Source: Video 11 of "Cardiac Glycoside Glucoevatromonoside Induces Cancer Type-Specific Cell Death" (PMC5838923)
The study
The authors test the plant cardiac glycoside glucoevatromonoside (GEV) on human cancer cell lines, and use inhibitors of particular cell death pathways to ask which of them, if any, matter in treated cells.

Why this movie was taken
It belongs to a set in which A549 human lung adenocarcinoma cells are imaged with an inhibitor, with or without GEV. The video numbering is inconsistent. This file is most likely GEV (50 nM) plus the calpain inhibitor PD 150606 (25 µM in the methods, 50 µM in the legend), but it could be GEV plus bafilomycin A1 (10 nM) or PD 150606 alone. Single panel, label-free brightfield-type IncuCyte images in grey; no fluorescent marker. One image every 3 h in a 72 h experiment; the printed clock runs from day 1, 12:00 to day 3, 0:00, taken here as 36 to 72 h elapsed. Scale bar 400 µm.

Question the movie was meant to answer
What do the shape, attachment and number of A549 cells do over time under this treatment?

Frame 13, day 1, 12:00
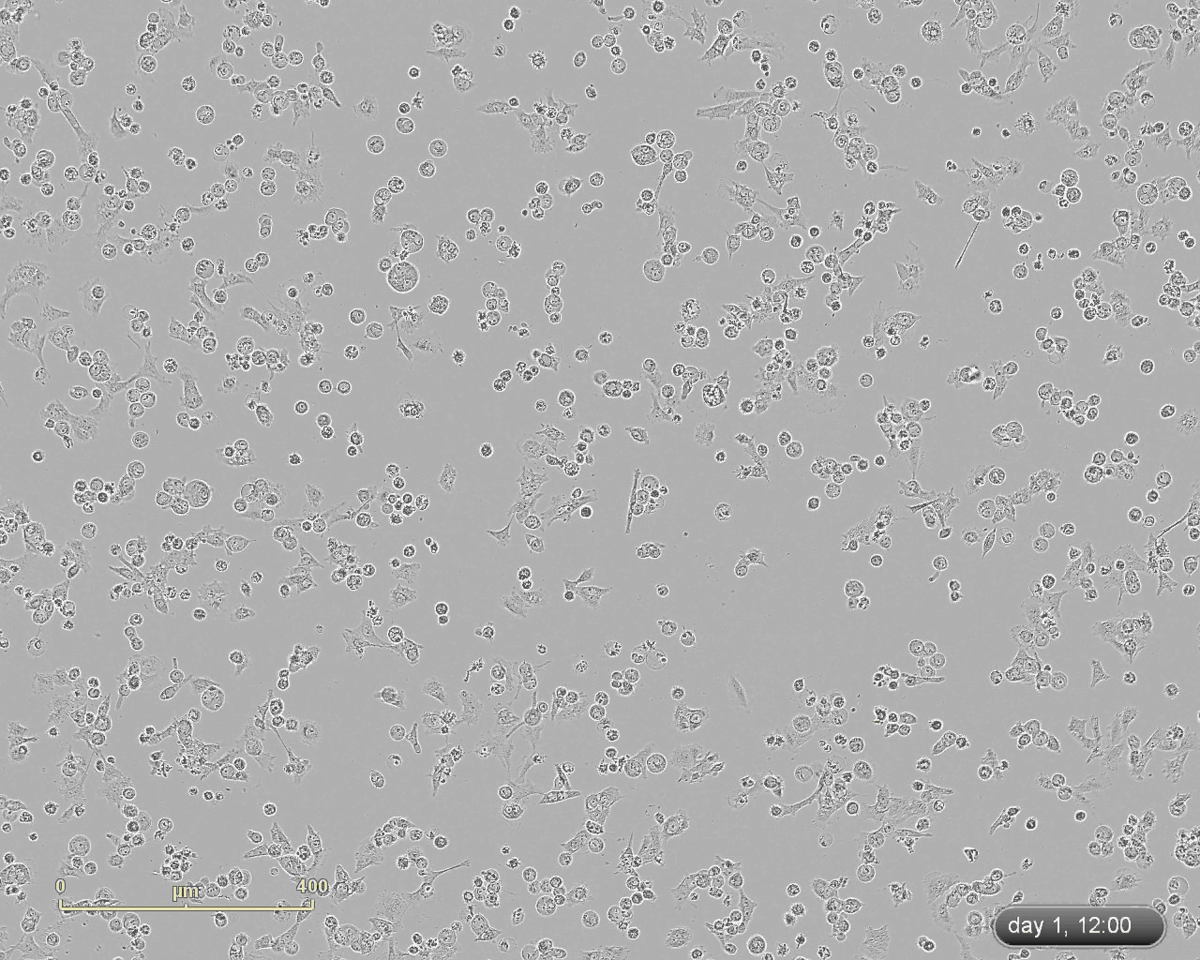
A549 cells are lung epithelial cancer cells that normally spread flat, grip the substrate through integrin adhesions tied to actin, and divide into cohesive islands. They depend on the Na+/K+-ATPase, which keeps potassium in and sodium out. Cardiac glycosides such as GEV block this pump. From other work, the resulting potassium loss suppresses protein synthesis [PMC2788214], and glycoside-treated non-rodent cells swell and detach [PMC7498651]. Calcium may also rise and activate calpains, proteases that cut adhesion and cytoskeletal proteins. If this is the PD 150606 plus GEV condition, it asks whether cells still fail with calpain inhibited. The treatment is not certain, but rounding this widespread resembles the GEV-only series and argues against the inhibitor alone.

At 36 h the population is already badly stressed. Instead of islands, many cells have rounded up, alone or in grape-like clusters, so they have lost much of their spread contact. Rounding for mitosis is unlikely to explain so many, especially with their coarse, granular interiors. The cells still spread are ragged and shrunken, and some keep only thin tethers, probably retraction fibres left as the body pulls in. A few spheres are greatly enlarged. The largest, about 50 µm across, holds several nucleus-like compartments with dark nucleoli, and it was still an elongated, apparently multinucleate cell at 27 h, so its size is not just swelling. Small knobbly clusters suggest blebbing or fragmentation, but without a viability marker, death and its route remain unproven.

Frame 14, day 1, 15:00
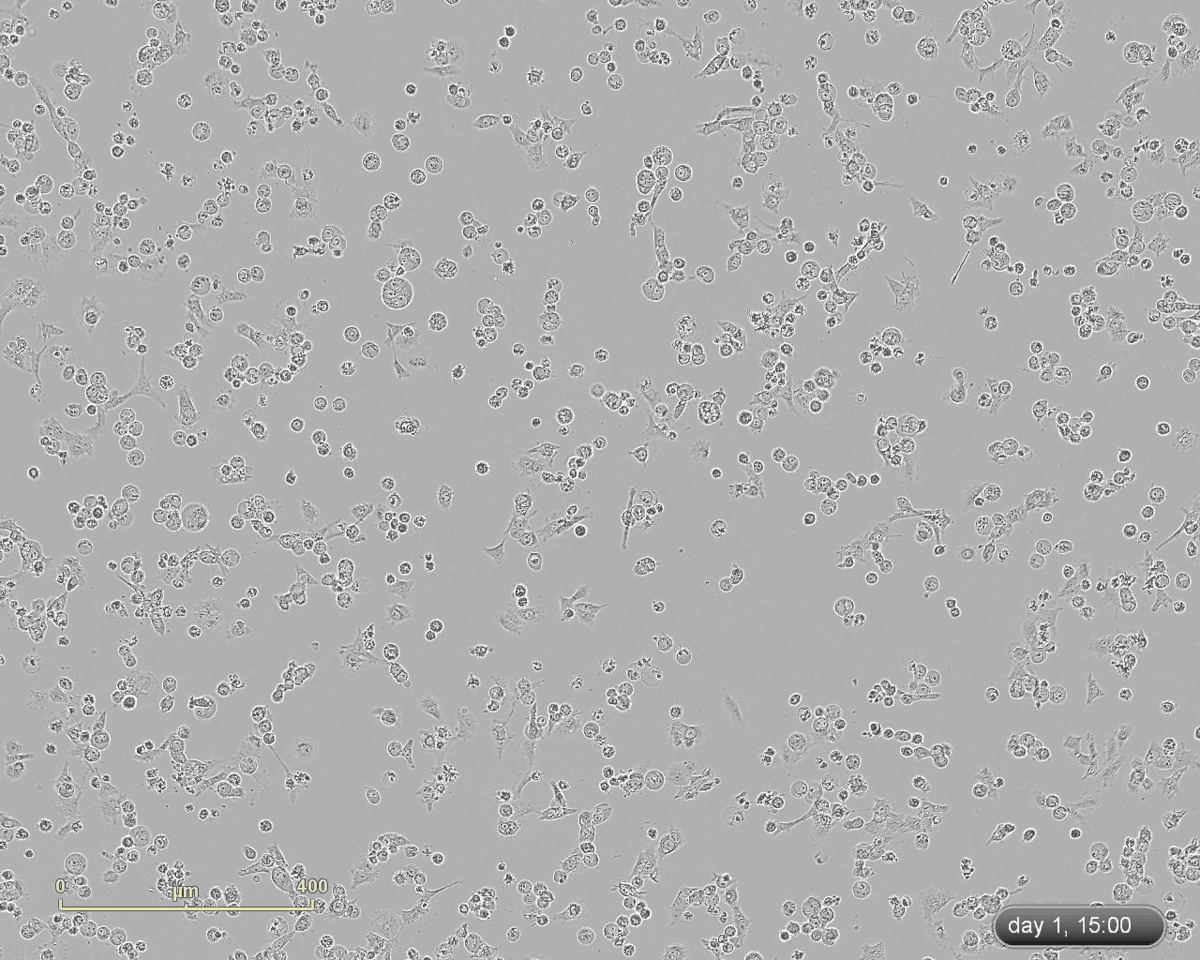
More cells are losing their grip, one at a time rather than in a sudden collapse. A spread cell that ended in a pointed process has become a sphere with a fine thread still reaching outward. That fits contraction of the cell body while a residual adhesion holds, and supports the retraction-fibre reading. Elsewhere, a flattened cell has pulled in to a compact, rough body against a greatly enlarged sphere, and a cell at the end of a long tether now looks more knobbly, probably from blebbing or breaking up.

Not all movement is inward. Beside two spheres that share a long, straight tether, a flat lobe draws out into a tapering process, so some cells can probably still push or pull on their actin.

Most spheres keep their places relative to their neighbours, so rounding has not yet meant wholesale detachment. Many stay round across 3 h, longer than mitosis usually lasts, which further weakens division as the explanation. The largest spheres persist without bursting, so any swelling is not causing rapid lysis. I see no clear division. If PD 150606 is present with GEV, calpain inhibition is not preserving attachment here, though the death route remains unresolved.

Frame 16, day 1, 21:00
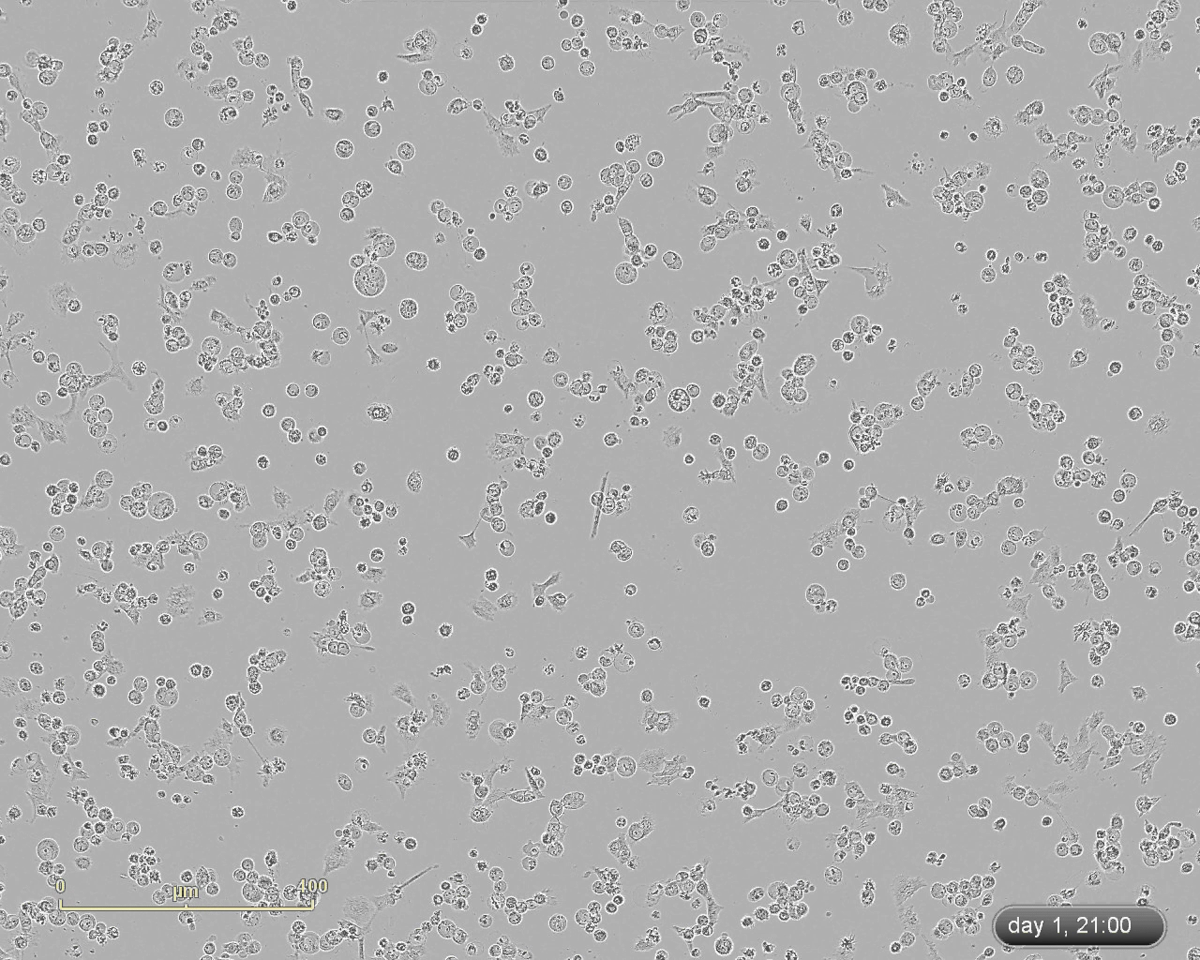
The population keeps failing cell by cell, but some cells still have a working cytoskeleton. One flattened, ragged cell extends a long, broad process toward a neighbouring cluster by 18:00, then pulls most of it back by 21:00 while its body stays put. Such reach and retraction probably needs actin turnover and ATP, so not every deformed cell is dead.

Elsewhere adhesion is still being lost. A long, straight tether disappears within 3 h as the cells around it gather into a tight clump of spheres. A branched cell is reduced to a compact body on a thin thread, and another cluster loses its flat margin.

One small sphere, intact until 18:00, has become a scatter of tiny pieces by 21:00. That suggests apoptosis-like fragmentation, although late breakup of an already dead cell is possible. Most spheres, including the largest, persist in place, and I see no clear division. If PD 150606 is present with GEV, calpain inhibition is not stopping the decline.

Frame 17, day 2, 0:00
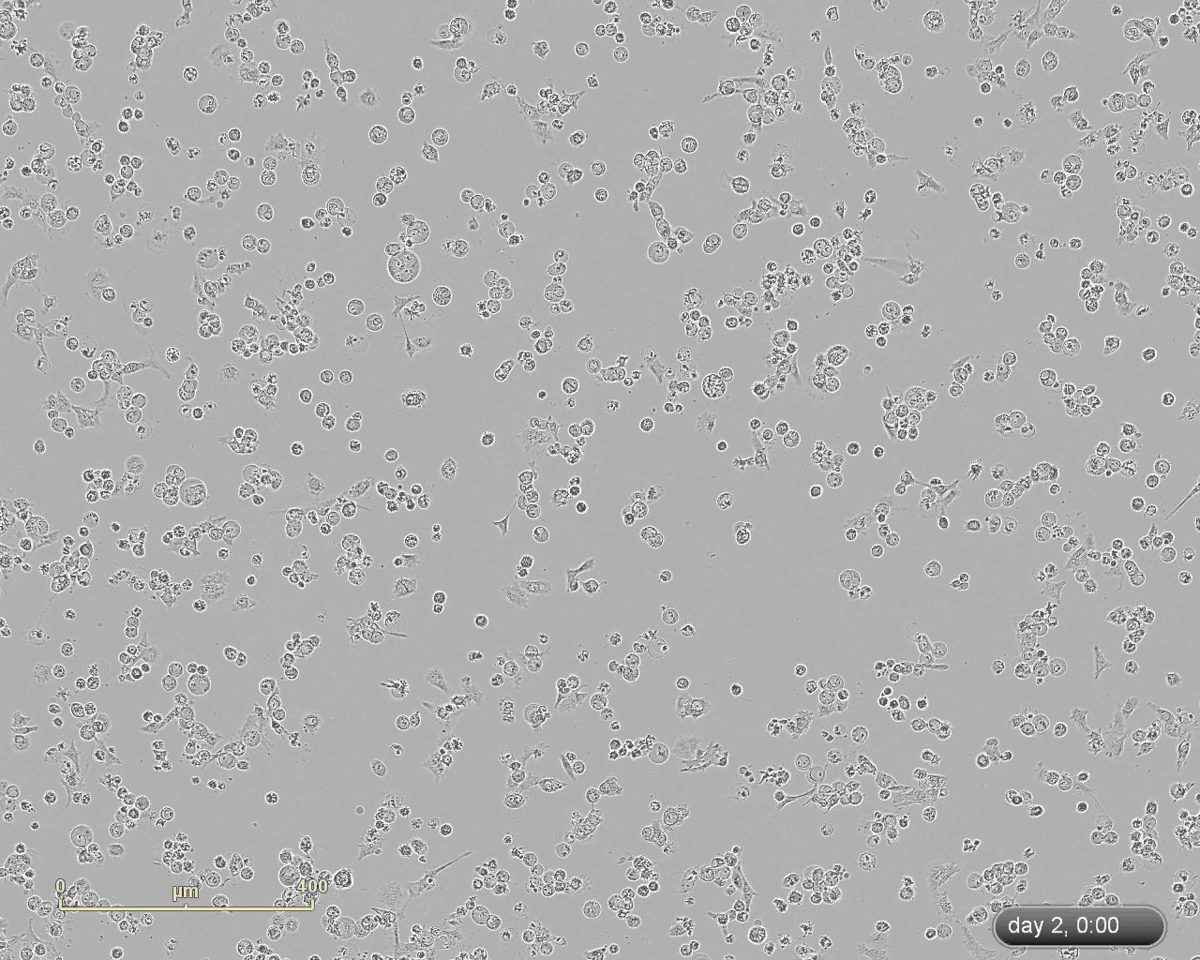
Most cells stay rounded and adhesion keeps slipping locally, but at least one cell is still actively remodelling. The flattened cell beside a grape-like cluster, apparently the one that pulled its process back by 21:00, now sends a long, tapering sheet to the cluster while its body becomes more compact. Renewed extension after retraction is hard to explain by passive shrinkage, so it probably still has ATP and working actin. In the cluster it touches, a broad triangular cell has lost its spread outline and only rounded bodies remain.

Another tight clump has loosened into smaller groups, suggesting weak cell–cell contacts. The earlier scatter of fragments is reduced to a small remnant, consistent with loose pieces drifting away after breakup.

Most spheres, including the largest, keep their relative positions once a whole-field shift is discounted. I see no clear division or widespread respreading. If PD 150606 is present with GEV, attachment is still not recovering, but some cells remain active.

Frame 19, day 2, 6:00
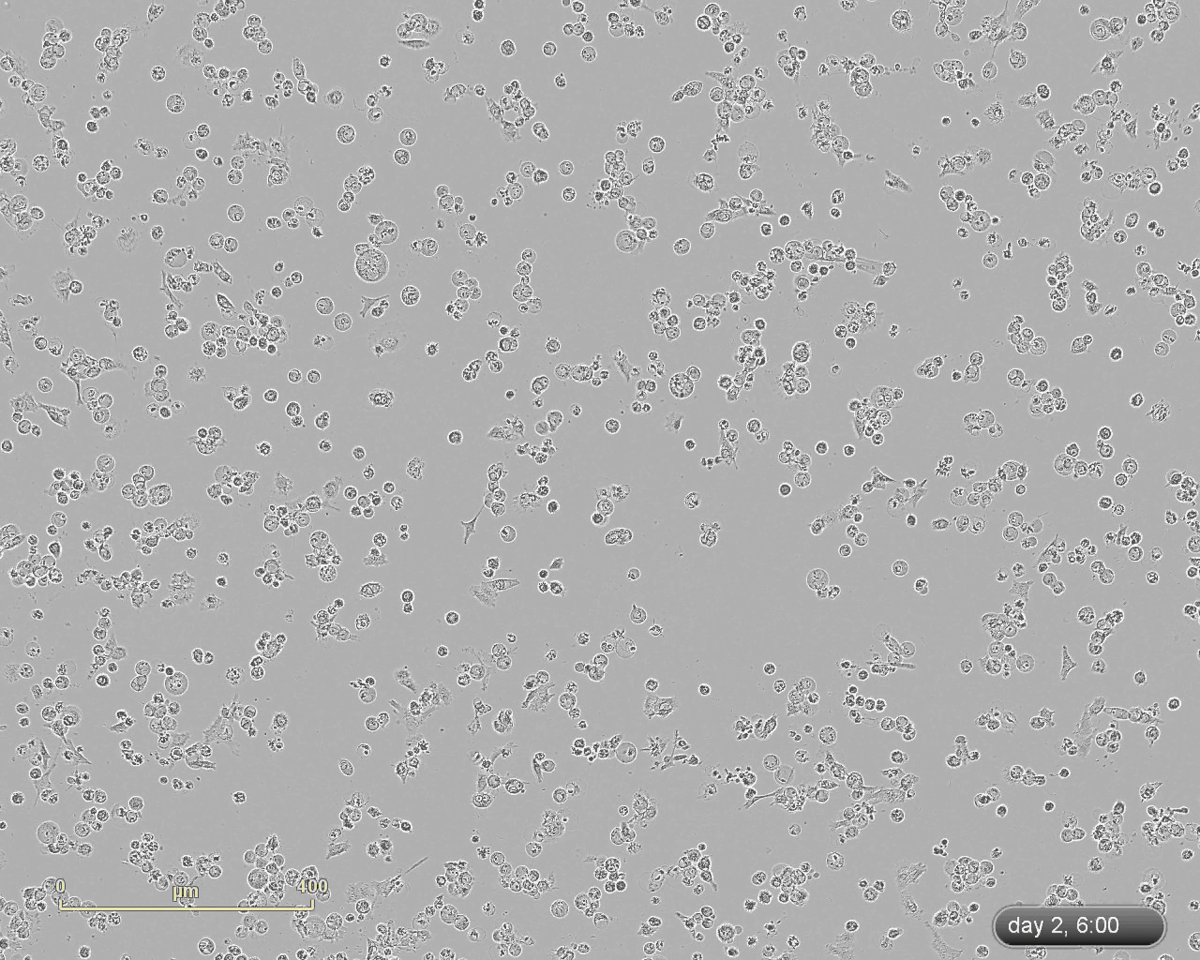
Attachment is still failing cell by cell, but a few cells keep making new contact with the substrate or with neighbours. A V-shaped cell collapses into compact bodies within the first 3 h, and a long, straight spike elsewhere disappears. A branched cluster keeps a curved bridge to the cell below it until 3:00. By 6:00 that bridge has parted, leaving a process hanging from the cluster, so tension probably exceeded the remaining adhesion.

Near the largest sphere, a thread joining two cells is gone by 3:00, and the lower, spindle-shaped cell has drawn into a compact body beside a thin, flat neighbour that was already spread. Local respreading does occur elsewhere: a cell that had rounded up against a small, dark sphere puts out a ragged fringe by 3:00 and keeps it at 6:00, probably driven by actin. The tapering sheet seen earlier still bridges to its cluster.

Another sphere, in a tight group, bulges by 6:00 into a clear, thin-edged bubble with its granules crowded to one side. This probably reflects water entry or a large membrane blister, as swelling is reported in other glycoside-treated non-rodent cells [PMC7498651].

Most spheres stay round in place, without clear division. If PD 150606 is present with GEV, the population is not recovering, though some cells remain active.

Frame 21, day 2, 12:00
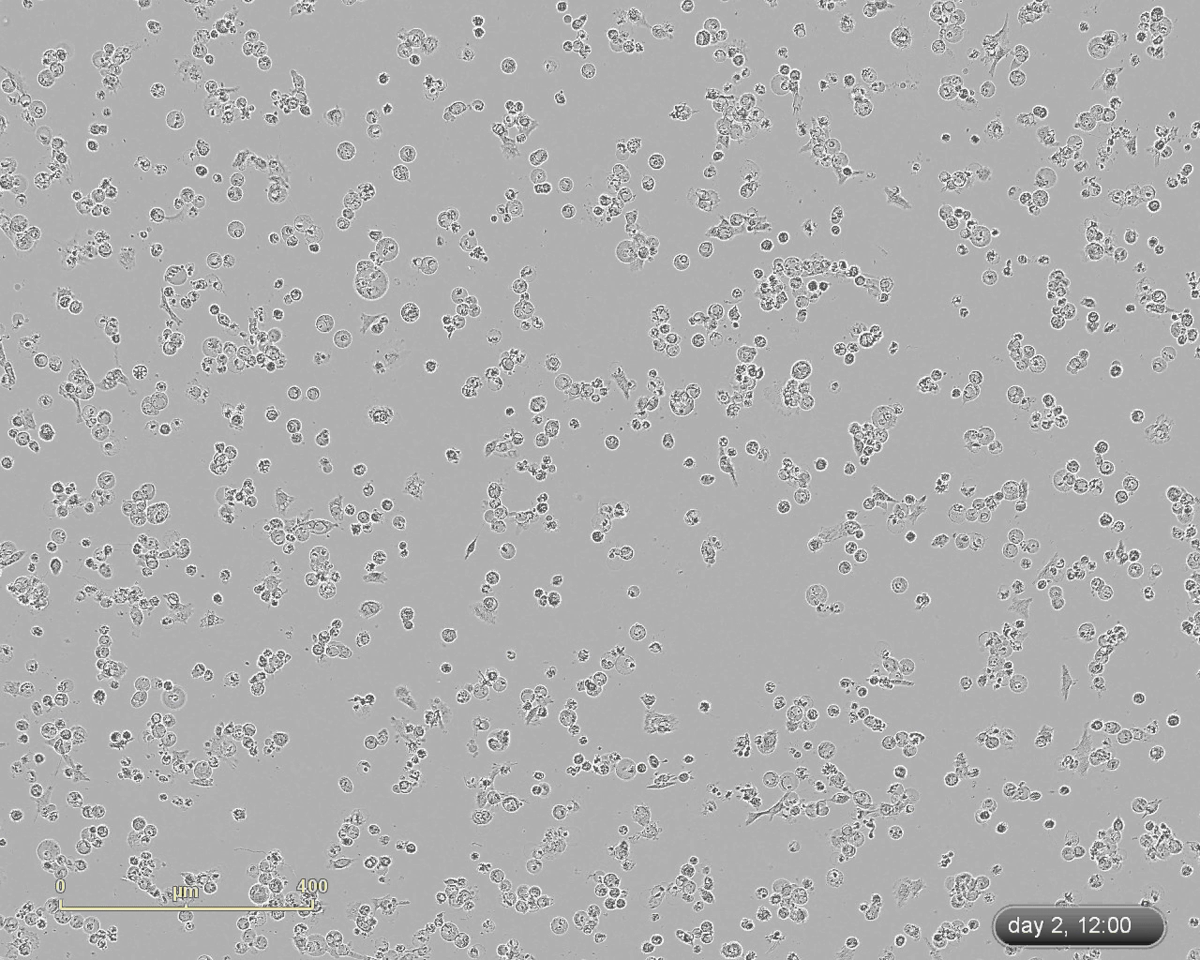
The remaining spread cells keep losing ground: most changes here are retractions, with few new extensions. The long sheet joining a row of spheres to an outlying cell is still stretched at 9:00 but shrinks to a short, ragged patch by 12:00, as the spheres beside it close up toward the outlying cell. A cell with a forked end, moored to a cluster by a thin process, is still attached at 9:00. By 12:00 it has pulled in to a thin spindle and the process has faded to a barely visible thread. A fan-shaped cell and a granular, flattened patch both stay spread until 9:00, then give way to compact spheres, so attachment can fail within one 3 h interval after holding for longer.

Some contractile and adhesive machinery probably still works. One ragged cell, the one that had begun to respread, broadens further by 9:00 and by 12:00 bridges a sphere on one side and a cluster on the other. The thin cell near the largest sphere remains flat but fainter, so it may be failing.

Most spheres stay in place, without clear division or mass detachment. If PD 150606 is present with GEV, calpain inhibition is still not restoring attachment.

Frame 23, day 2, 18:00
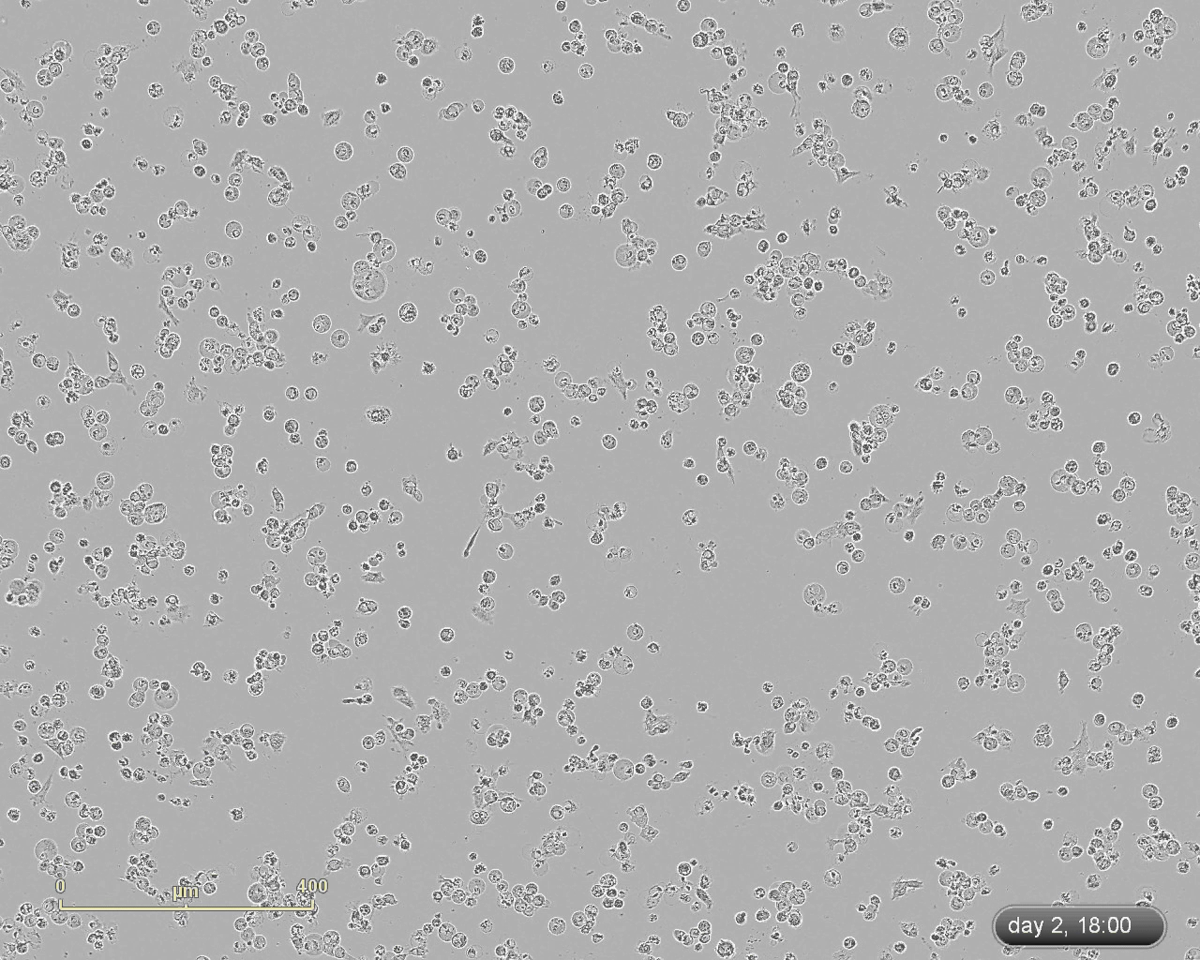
The few cells still able to move keep changing shape, but little of it restores stable attachment. A knobbly group of rounded bodies sends out a short process by 15:00 and holds it at 18:00. The thin spindle that had pulled away from its cluster is shortest at 15:00, with no thread left, then lengthens markedly back toward that cluster by 18:00. Both probably need working actin and ATP. Another isolated spindle shrinks to a compact body instead.

Adhesion is failing elsewhere. The remnant of the long sheet survives only as a small, flat patch between spheres, and a spread cell that holds its shape until 15:00 has become small, compact bodies by 18:00. The thin cell near the largest sphere has drawn into a spiky, granular body.

Some rounded cells now break down rather than persist. A pale sphere in the spindle's cluster is gone by 15:00, leaving a faint outline and specks. Another sphere, smooth and pale at 15:00, is a few dark remnants by 18:00. The largest sphere, its contents gathered around a clear region, grows slightly and its rim dims. Swelling with membrane failure is the likeliest reading, although no dye tests it. Most spheres stay in place, without clear division. If PD 150606 is present with GEV, there is still no recovery.

